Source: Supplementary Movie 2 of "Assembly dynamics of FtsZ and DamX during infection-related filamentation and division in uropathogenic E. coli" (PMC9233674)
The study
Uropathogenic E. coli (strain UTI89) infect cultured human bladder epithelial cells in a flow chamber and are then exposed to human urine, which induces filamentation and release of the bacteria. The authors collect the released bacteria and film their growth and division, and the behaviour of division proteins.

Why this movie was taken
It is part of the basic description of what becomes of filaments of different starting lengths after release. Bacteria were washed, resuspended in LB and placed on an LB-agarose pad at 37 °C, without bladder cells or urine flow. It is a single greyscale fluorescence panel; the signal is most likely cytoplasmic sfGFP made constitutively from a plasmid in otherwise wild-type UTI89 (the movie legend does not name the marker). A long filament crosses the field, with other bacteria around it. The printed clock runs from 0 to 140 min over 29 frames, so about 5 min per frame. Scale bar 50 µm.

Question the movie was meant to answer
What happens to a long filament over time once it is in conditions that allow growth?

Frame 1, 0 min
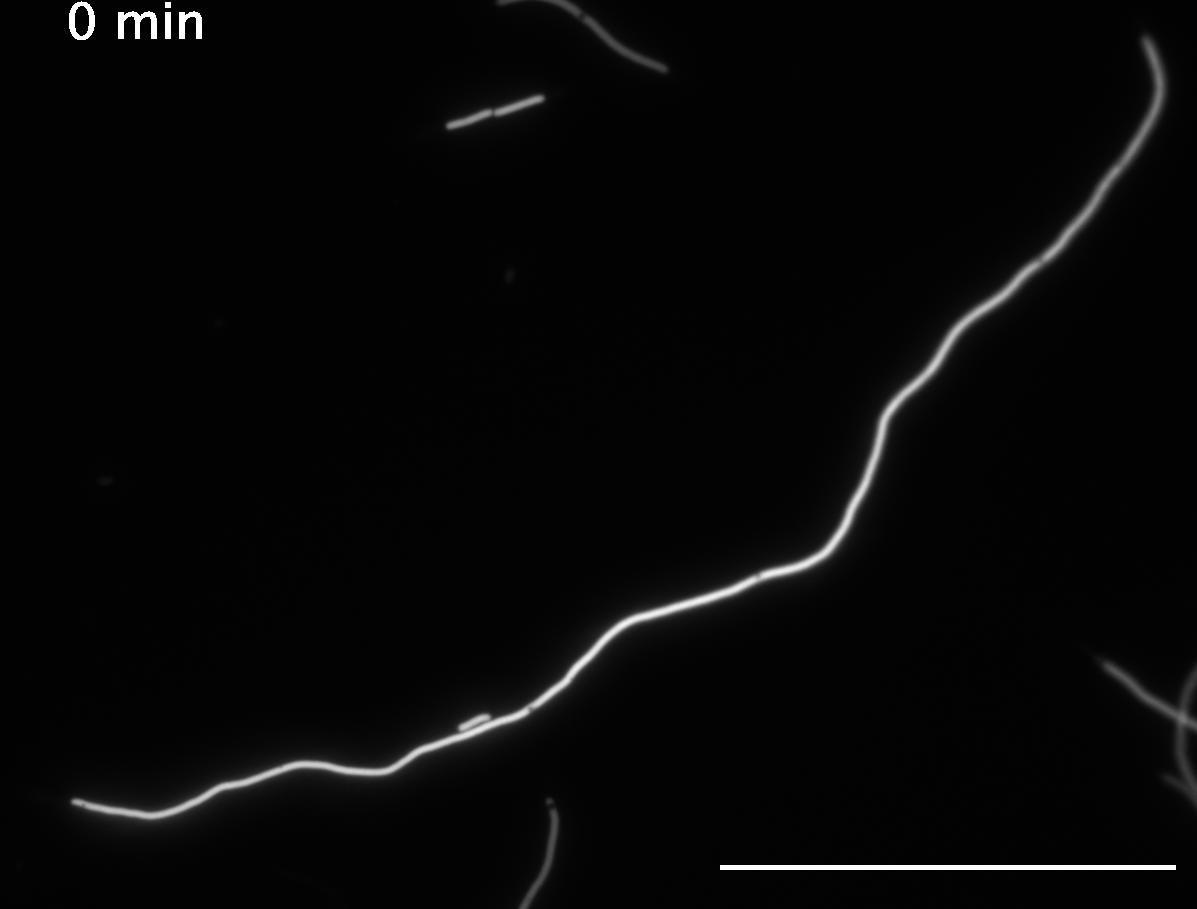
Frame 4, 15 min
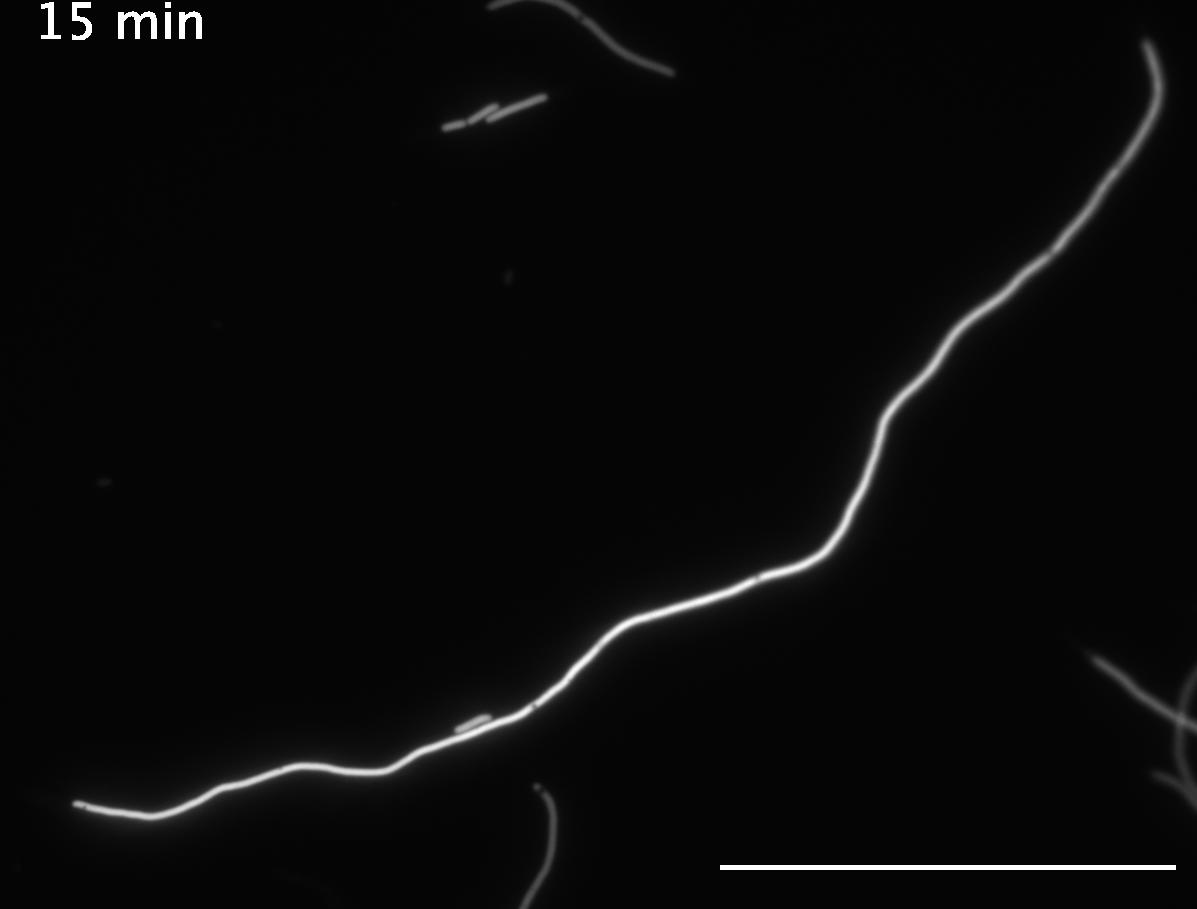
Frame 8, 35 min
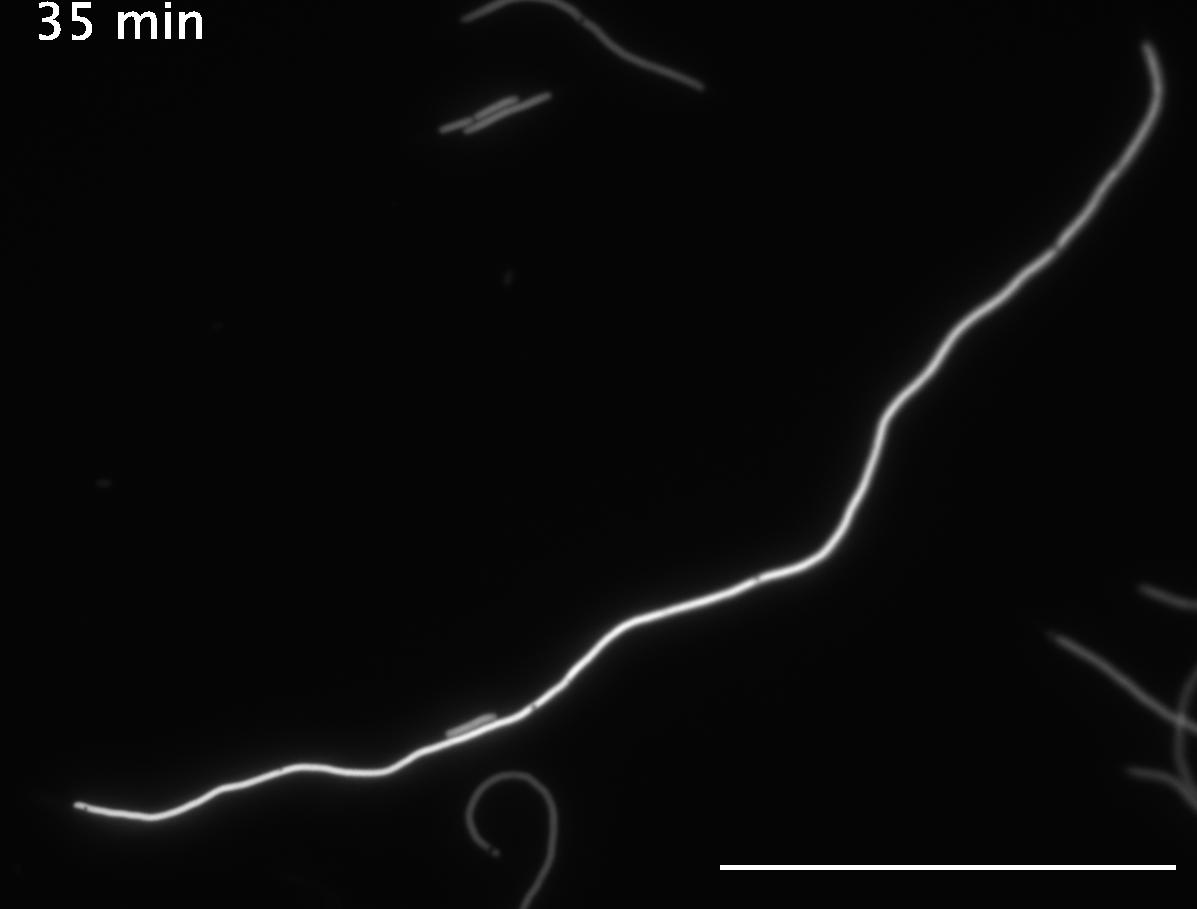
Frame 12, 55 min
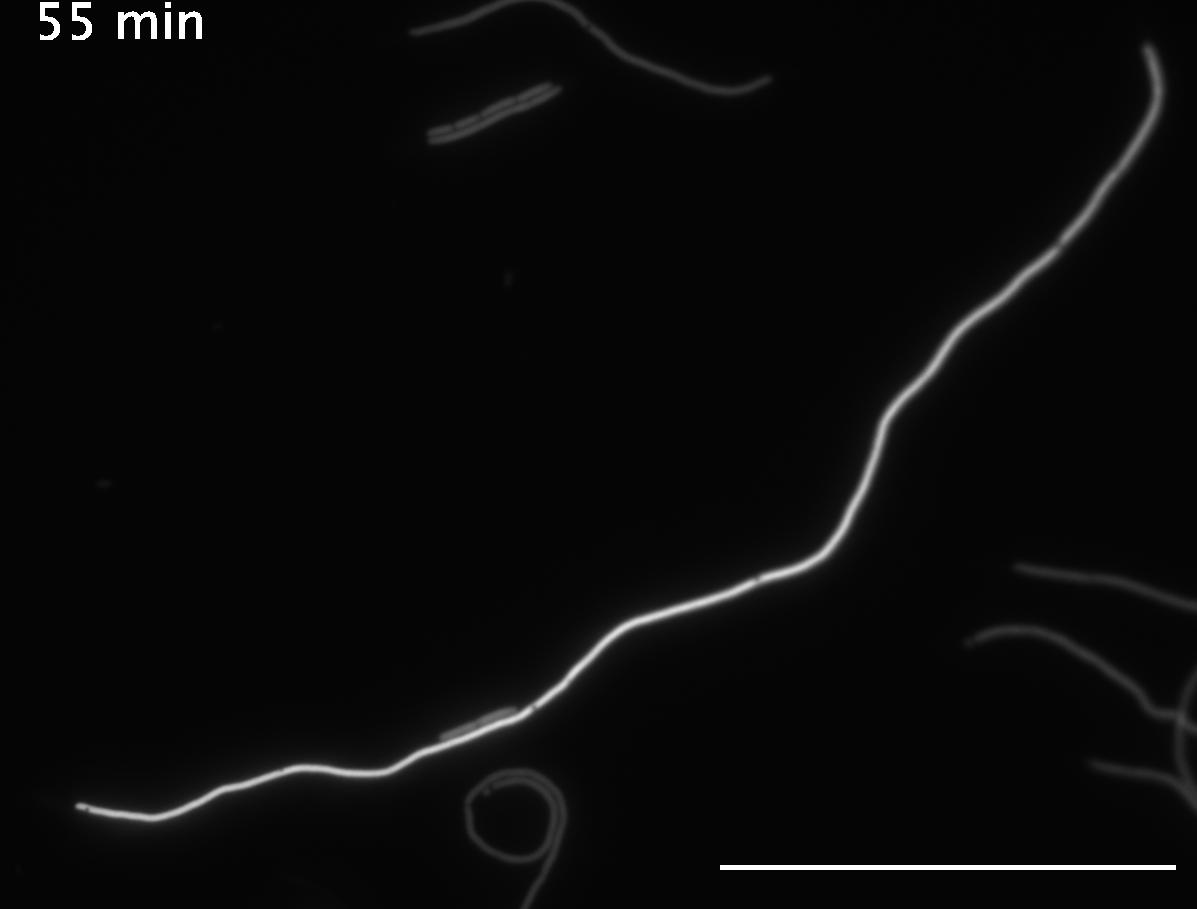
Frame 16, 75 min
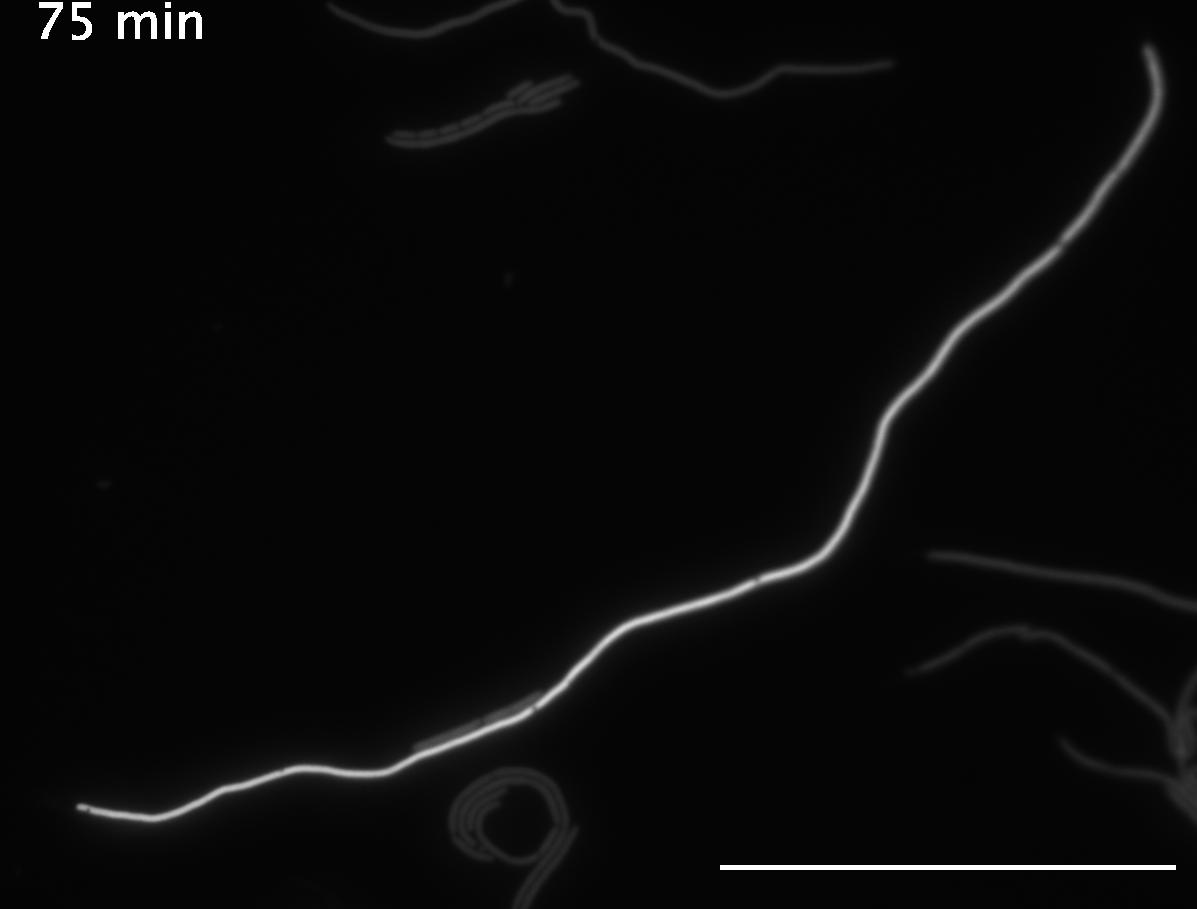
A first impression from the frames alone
Non-growing bodies differ in reporter history: the long filament only dims, while two others brighten when growth stops. Seen: the long filament loses brightness slowly and never brightens. The filament whose tip stalls near 75 min brightens at unchanged width, and the tip piece left after the burst brightens from 115 min. Established: a constitutive reporter accumulates when synthesis continues without dilution by growth. Inference: the long filament probably has little or no net protein synthesis, while the other two may still be translating. That would separate an inactive cell from one that has only paused, which retained fluorescence alone cannot do. Differences in focus, illumination, starting brightness or shrinkage could mimic this.

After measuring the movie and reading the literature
Some stalled bacteria still brighten with GFP
In one field of bacteria released from infected bladder cells, one filament that paused and two small cells pinched off a single bursting filament became about 35 to 60 percent brighter while barely or not growing, which suggests they were still making protein, whereas one very bright 160-micrometre filament mostly faded, which fits a dead cell but does not prove it.

The missing tests come first: there is no bleaching control, no linear raw data and no viability dye in these cells, so protein synthesis is inferred, not measured. The counts are small: one paused filament, three pieces separating from one burst filament, and one long filament.

Growing bacteria here dim mainly because they dilute their GFP: the upper-left colony expands about sevenfold while its total fluorescence rises about 60%. A body that stops growing but still makes GFP should therefore brighten.

The clearest case is the tip piece in Movie 2. It stops advancing and begins to brighten at 110 min, one frame before its parent disappears. Its total signal rises 58% over the next 25 min of tracking while it shortens slightly; shrinkage cannot raise a total. Movie 1 appears to cover the same field. There, a piece at the other end stays phase-dark beside the parent's ghost and gains 35% in 15 min. A third piece was lost within one frame of the burst, so 2 of 3 pieces survived and brightened. These come from one filament, and the Movie 1 piece may have grown slightly, since its thresholded area rose 19%.

A filament entering from the right also brightens when its tip nearly stops: 349 to 516 per px in 15 min, uniformly along the visible part. A neighbour dims over that interval. However, the signal is then flat for 20 min and drops by a third within 10 min of resumed advance. That is sharper than simple accumulation and dilution, and the off-frame part of the cell is unseen.

The contrast with the 160 um filament is weaker than claimed. It does not grow and loses about 26% of its signal, as a bleaching, inactive cell would. But its right end rises about 13% mid-movie, possibly focus or illumination. It is also about 7-10 times brighter per length than the tip piece, so equal absolute synthesis would change it by only about 1.3% per frame, close to its observed loss of 1.1%. Dimming therefore does not exclude synthesis.

The stalled bodies gain signal faster per area than the colony while rising, but the colony figures are noisy, the paused filament's gain stops, and lineages may differ in expression.

The source paper describes elongation, lysis and live/dead staining, and infers metabolic heterogeneity from division and elongation. It does not report sfGFP over time in the text and figures examined (Figs 1 and 2). Reporter build-up without dilution is established knowledge. What remains is a new instance of a known kind: a hint that surviving pieces of one lysing filament were stalled yet active, and a caution that fading alone does not identify a dead one.

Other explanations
(a) Shrinkage or water loss: cannot raise the tip piece's total; the paused filament neither narrows nor retracts in view. About 5% (piece), 15% (paused).
(b) Focus, illumination or non-linear display: lower neighbour shows no step at frames 15-18; about 5-10% as whole cause. Remains a serious candidate for the long filament's right end.
(c) Late GFP maturation: established time scale is of order 10 min and should saturate; the tip piece still rises at 25 min. Under 10%.
(d) Cytoplasmic exchange with the off-frame part of the paused filament: about 20%; not possible for detached pieces.
(e) Dilution ending with an unchanged synthesis rate, versus raised output on arrest: the colony's net gain is noisy, -0.4 to 1.7 units per px per frame, against about 3 for the tip piece and about 4-5 for the paused filament during its rise (near 0 during its plateau). Lineage differences in expression explain this equally well.
(f) Long filament still synthesising, hidden by bleaching and high starting brightness: about 25%.

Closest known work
Nearest opened: PMC9233674 (source; same filaments and fate classes, no reporter-intensity history). Also opened in passages: PMC4981707, same infection model and filament reversal; passages seen contain no single-cell GFP accumulation after arrest.
Abstract only, leads not tests: PMC2377270 (GFP dilution to monitor E. coli division), PMC5534100 (quiescent E. coli keep expressing recombinant protein), PMC11666246 (growth and transcription in replication-arrested E. coli).
Left as new: only the instance, namely two cells pinched off one filament around the time it lysed that gain sfGFP while stalled. The principle is established knowledge. Six searches at most were used on this, so absence from print is not shown.

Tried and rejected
Peak brightness alone (confounded by shrinkage), replaced by integrals. Whole-field exposure step, rejected by the lower neighbour; an earlier control that showed a rise was discarded because its tip positions jumped. Colony totals at frames 21-23 merged with the burst filament, not used. Relative-threshold segmentation of the Movie 1 piece failed and frame 29 failed in a check, so frames 25-28 are used. Phase-darkness trend of that piece was inconclusive. An apparently sharp compartment boundary in the long filament proved a gradual gradient. Movie 3 photometry abandoned because of display rescaling.

